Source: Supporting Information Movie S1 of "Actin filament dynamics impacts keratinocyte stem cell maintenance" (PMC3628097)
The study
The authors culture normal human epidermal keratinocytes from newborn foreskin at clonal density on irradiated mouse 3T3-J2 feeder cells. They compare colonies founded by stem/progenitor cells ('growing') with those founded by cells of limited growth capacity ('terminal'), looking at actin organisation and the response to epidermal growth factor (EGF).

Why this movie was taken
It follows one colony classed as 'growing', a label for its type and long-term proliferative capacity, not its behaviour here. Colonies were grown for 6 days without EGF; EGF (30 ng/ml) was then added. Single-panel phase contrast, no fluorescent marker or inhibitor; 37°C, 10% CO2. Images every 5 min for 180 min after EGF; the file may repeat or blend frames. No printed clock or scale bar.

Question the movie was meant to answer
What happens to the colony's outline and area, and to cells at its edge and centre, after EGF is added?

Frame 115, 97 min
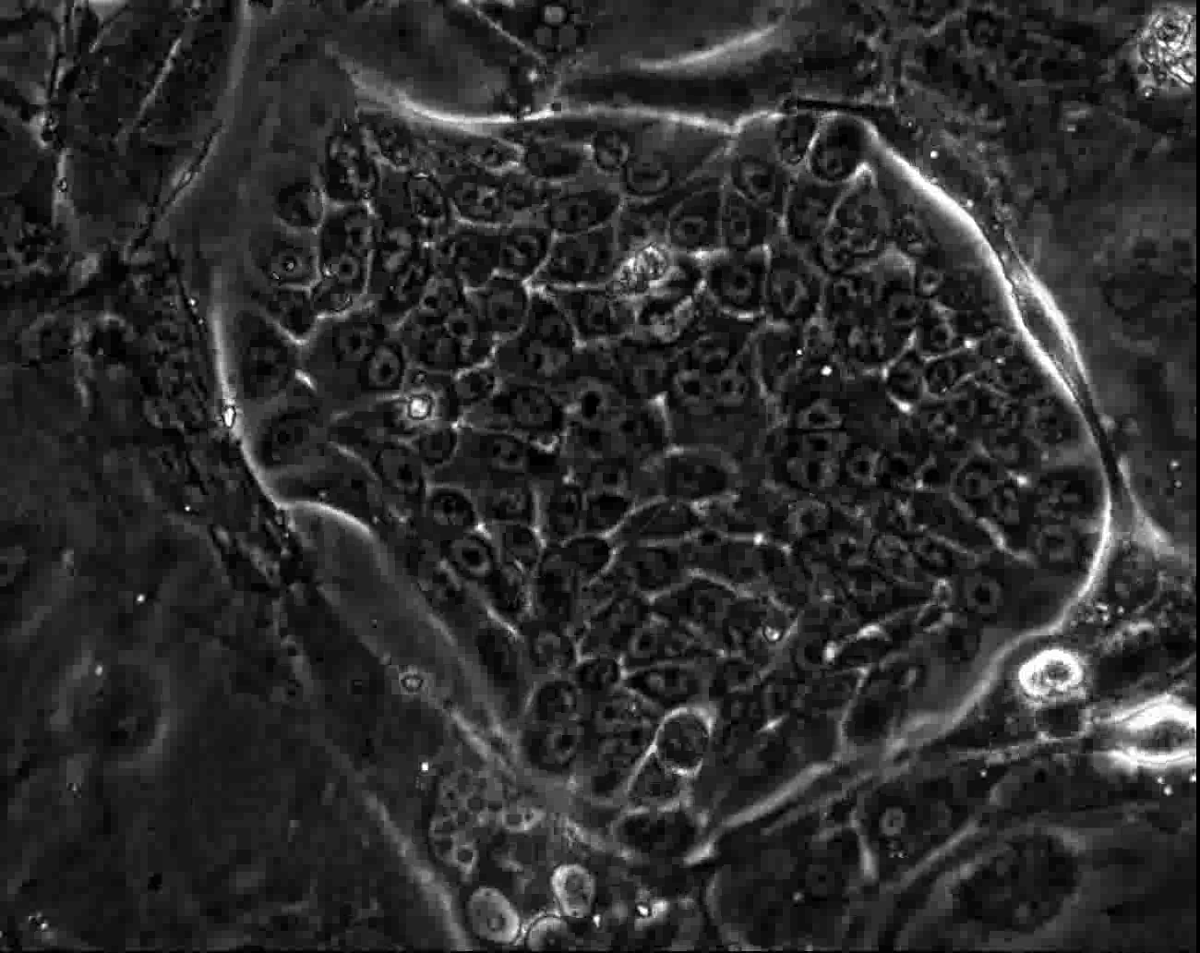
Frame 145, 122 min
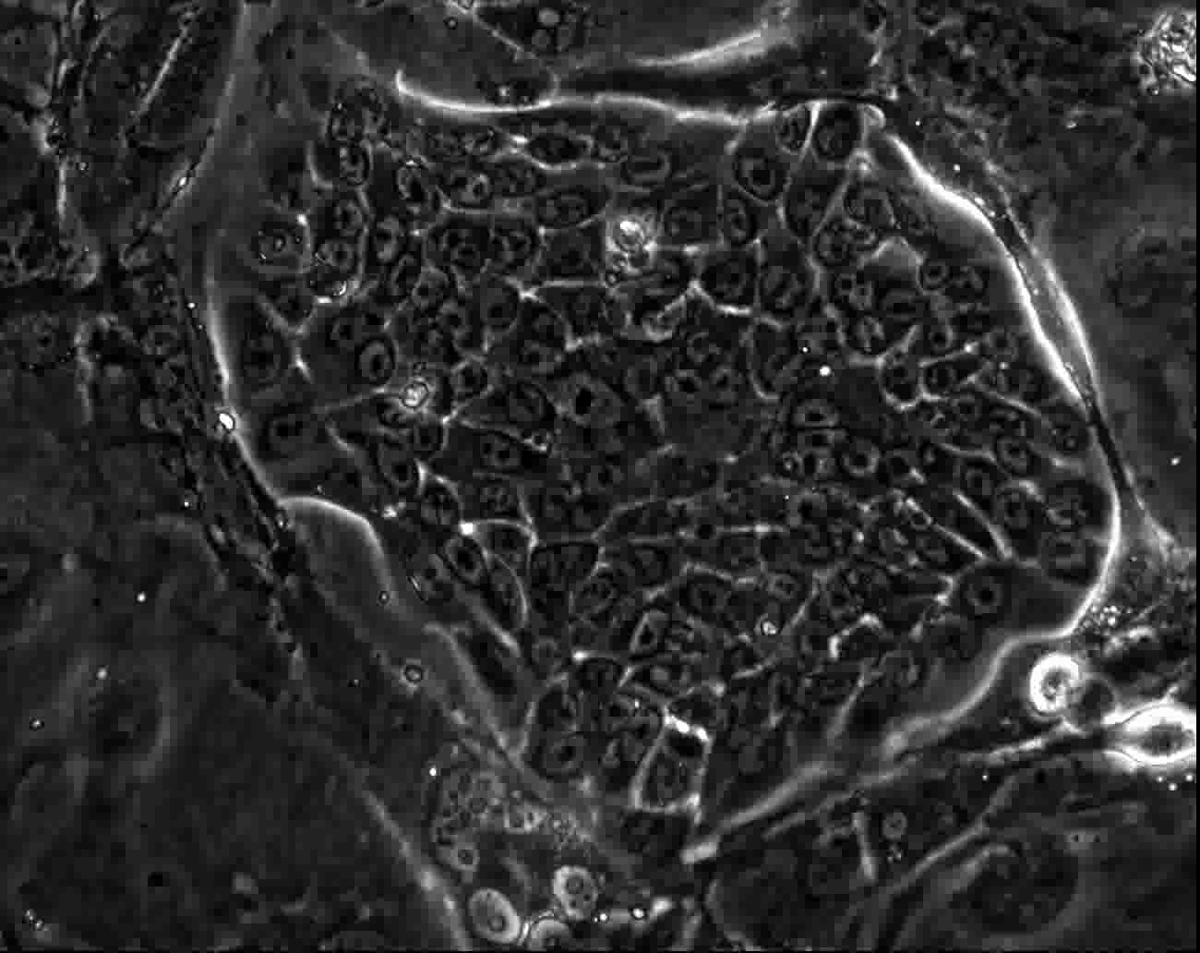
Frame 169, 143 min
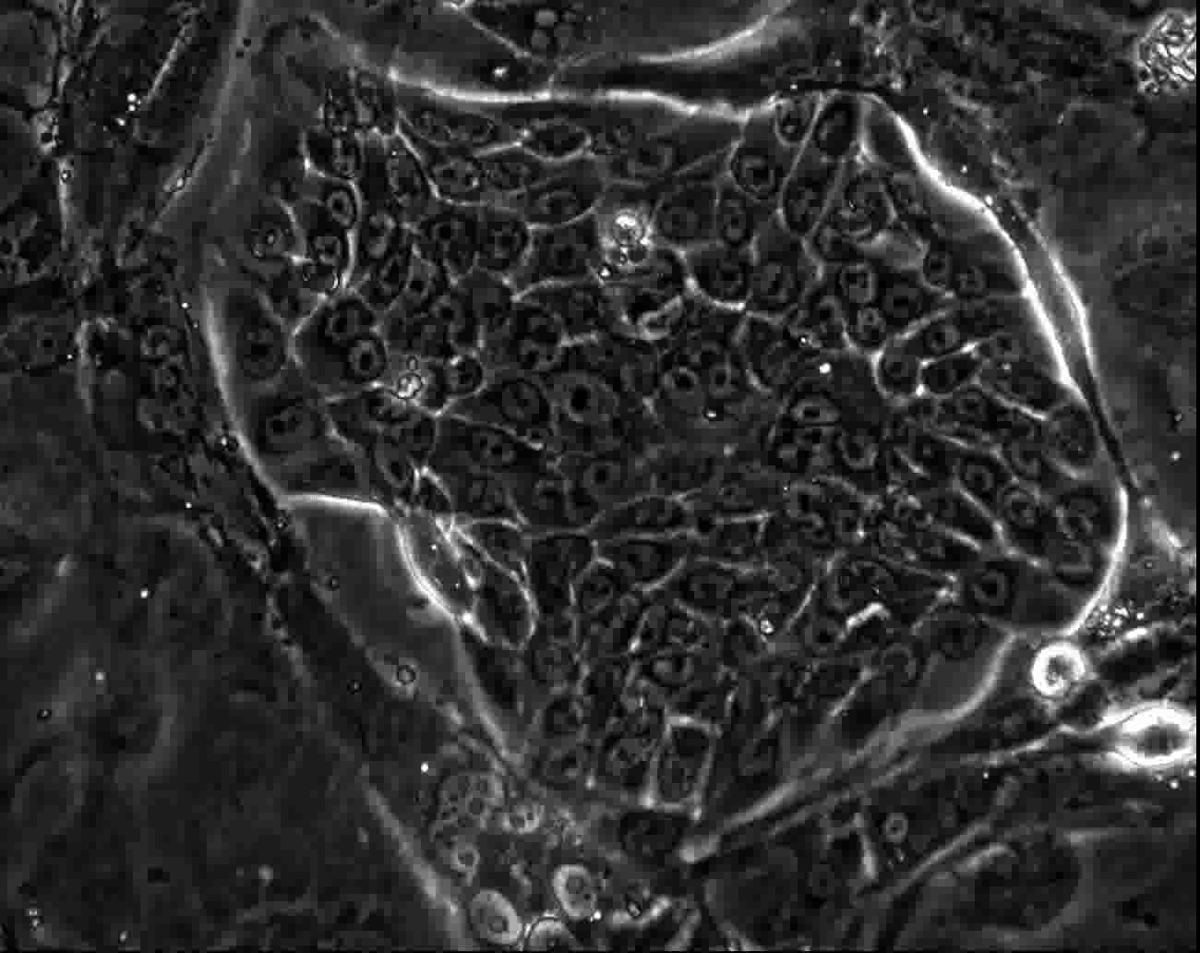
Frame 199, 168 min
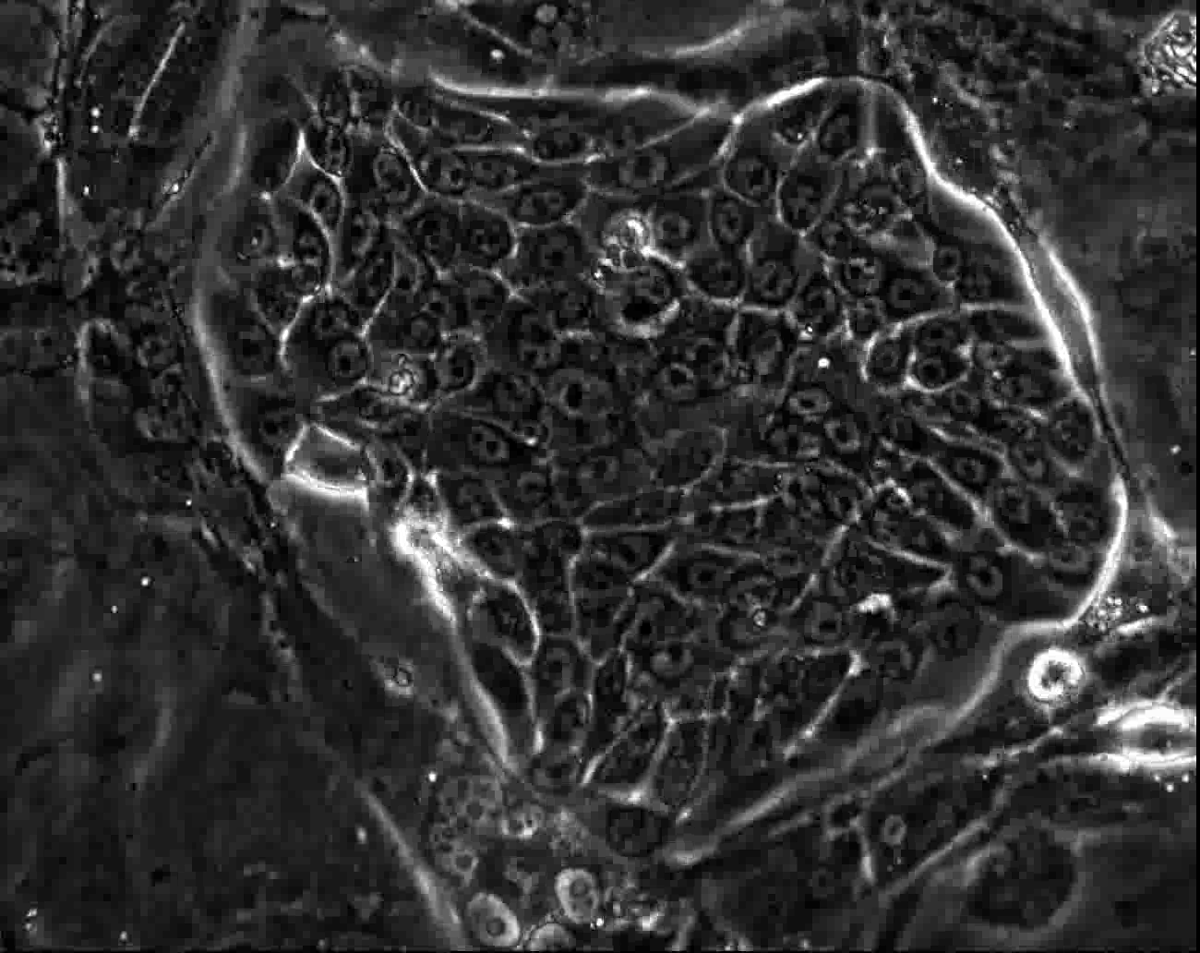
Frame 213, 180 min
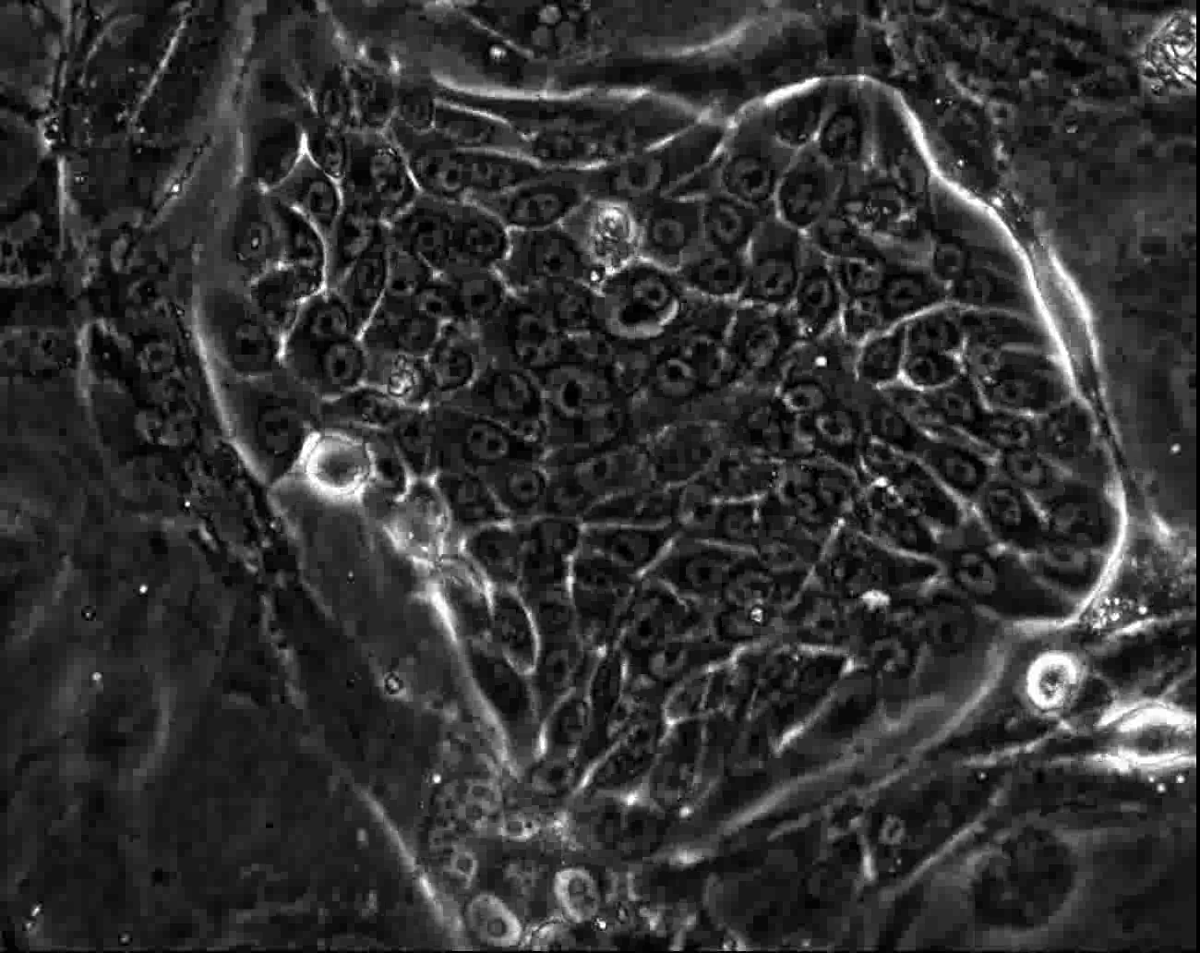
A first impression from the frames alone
Neighbouring edge cells round one after the other where the lamella has just failed. After the snap-back, one edge cell becomes a round bright body (about 154-159 min), elongates and then turns irregular and two-lobed. Its neighbour becomes four-sided by 168 min and round by about 178 min. Neither the place nor the order is explained by a general spreading response. Either two mitoses fall next to each other, or retraction or rounding of one cell unloads or pulls its neighbour. Mitotic rounding does raise cortical tension and reduce substrate adhesion, so a mitosis could itself cause the retraction. Chromosomes are not visible and the second cell's outcome is not recorded.

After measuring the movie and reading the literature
Neighbouring edge cells round up, one dividing
At the edge of one skin-cell colony given EGF, a cell pulled in its front, rounded up and appeared to divide while the nearby edge shifted with it; about 25 minutes later a neighbouring cell also pulled in and rounded, but nothing shows that the first caused the second.

Not testable here: whether the first cell caused the second to round. There is one pair, no marker, no second growing colony, and the second cell's outcome lies beyond the end of the file.

The observation itself is real. The file contains 36 true images at 5-min spacing and the background is nearly still during the event. On the lower-left margin, one edge keratinocyte pushed its front outward for nearly two hours. Between 130 and 135 min the front jumped back by about 30 px. Its nucleus was no longer visible by 140 min. The cell was a bright ball at 150-155 min, oval at 160, pinched at 165 and two-lobed with a neck at 170-175 min. This is the ordinary order of mitotic entry and cytokinesis, though chromosomes are unmarked. An interior cell in the same movie goes from a metaphase-like band to two daughters, so division is recognisable here. The snap-back is best read as the start of mitosis, not an earlier failure that caused rounding.

A second edge cell, separated by a narrow cell set slightly back, pulled in at 155-160 min, looked four-sided at 165 and round at 175 min, the last image. It is probably entering mitosis too.

Did the first affect the second? At the snap-back step the second cell's edge moved inward. The shift exceeded all 24 earlier steps at the 3 of 7 positions nearest the first cell and was within background at the other four. The near end was already drifting inward before that step, and the nearest line crosses a corner shared with other cells. A local pull is therefore likely but inferred. Triggering is less likely: the second cell's retraction came about 25 min later and was largest at the far end, which had not moved.

Chance suffices. With about 25 edge cells and an 18-36 h cycle, such a pair is expected in 11-36% of 3-h movies. Expanding keratinocyte colonies cycle in 19 h, and growing colonies in the source paper roughly double in area in 20-30 h.

The pattern did not repeat in the terminal-colony movie (0 of 1) or after an early bright pair in this movie (0 of 1). The source paper does not mention rounding or division in the text, figures and supplements seen; Fig 3 could not be viewed. Retraction at mitotic entry and pulling on neighbours are established. What remains is one pair, compatible with coincidence.

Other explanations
1. Triggering: cell 1's retraction unloads or pulls cell 2 and brings on its rounding. For: order, closeness, near-end edge shift. Against: 25-min delay, retraction biggest at the unmoved far end, chance pairing not rare. About 10%.
2. Cell 2 rounds in interphase, dies or is extruded. For: outcome unseen; partial loss of adhesion can round interphase cells (PMC10165398, abstract only). Against: same sequence and bright ring as cell 1, no blebbing by the end. About 20%, overlapping rival 1.
3. Cell 1 dying. For: irregular bright end shape. Against: nucleus loss, sphere, elongation, neck in that order; no fragmentation. About 8%.
4. EGF-driven contraction of the edge. Against: only these cells, over 2 h after EGF; the paper's contraction is in terminal colonies within 30 min. Under 5%.
5. Artefact (splice, drift, focus): not supported; background steady across the event.

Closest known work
Nearest opened: PMC7423972 (passages read), review: cells lose substrate adhesion and round at mitotic entry; in a flat, stretched epithelium rounding cells may pull on neighbours, and in MDCK monolayers mitotic cells exert force on neighbours and substrate (Uroz 2018, cited there, not opened). Same: retraction, rounding, neighbour moved. Left over: a second rounding next door 25 min later, one pair, no causal test.
PMC10104879 (passages read): mitotic cells weaken matrix adhesion and strengthen adhesion to neighbours; cell lines by force spectroscopy.
PMC10935907 (passages read): 19 h cycle in expanding human keratinocyte colonies; no neighbour clustering in the passages read.
PMC6131553 (passages read): division orientation in migrating keratinocyte sheets; no neighbour-to-neighbour rounding in the passages read.
Openings only, not opened: PMC9106588, PMC4910015, PMC10165398, PMC6381790, PMC4268690.

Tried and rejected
Threshold-and-fill segmentation merged the cells with neighbouring bright rims; replaced by ring score. A single kymograph at cell 2's right end jumped features at k22-23; replaced by seven tracked lines with a background test. My first claim of a graded shift along the whole arc was narrowed: four of seven positions are within background. A four-sided outline alone is not a sign of rounding: a bottom-edge cell looked so at 120-145 min and was not seen to become a bright ball. A full count of mitoses failed because blocky compression hides nuclei.

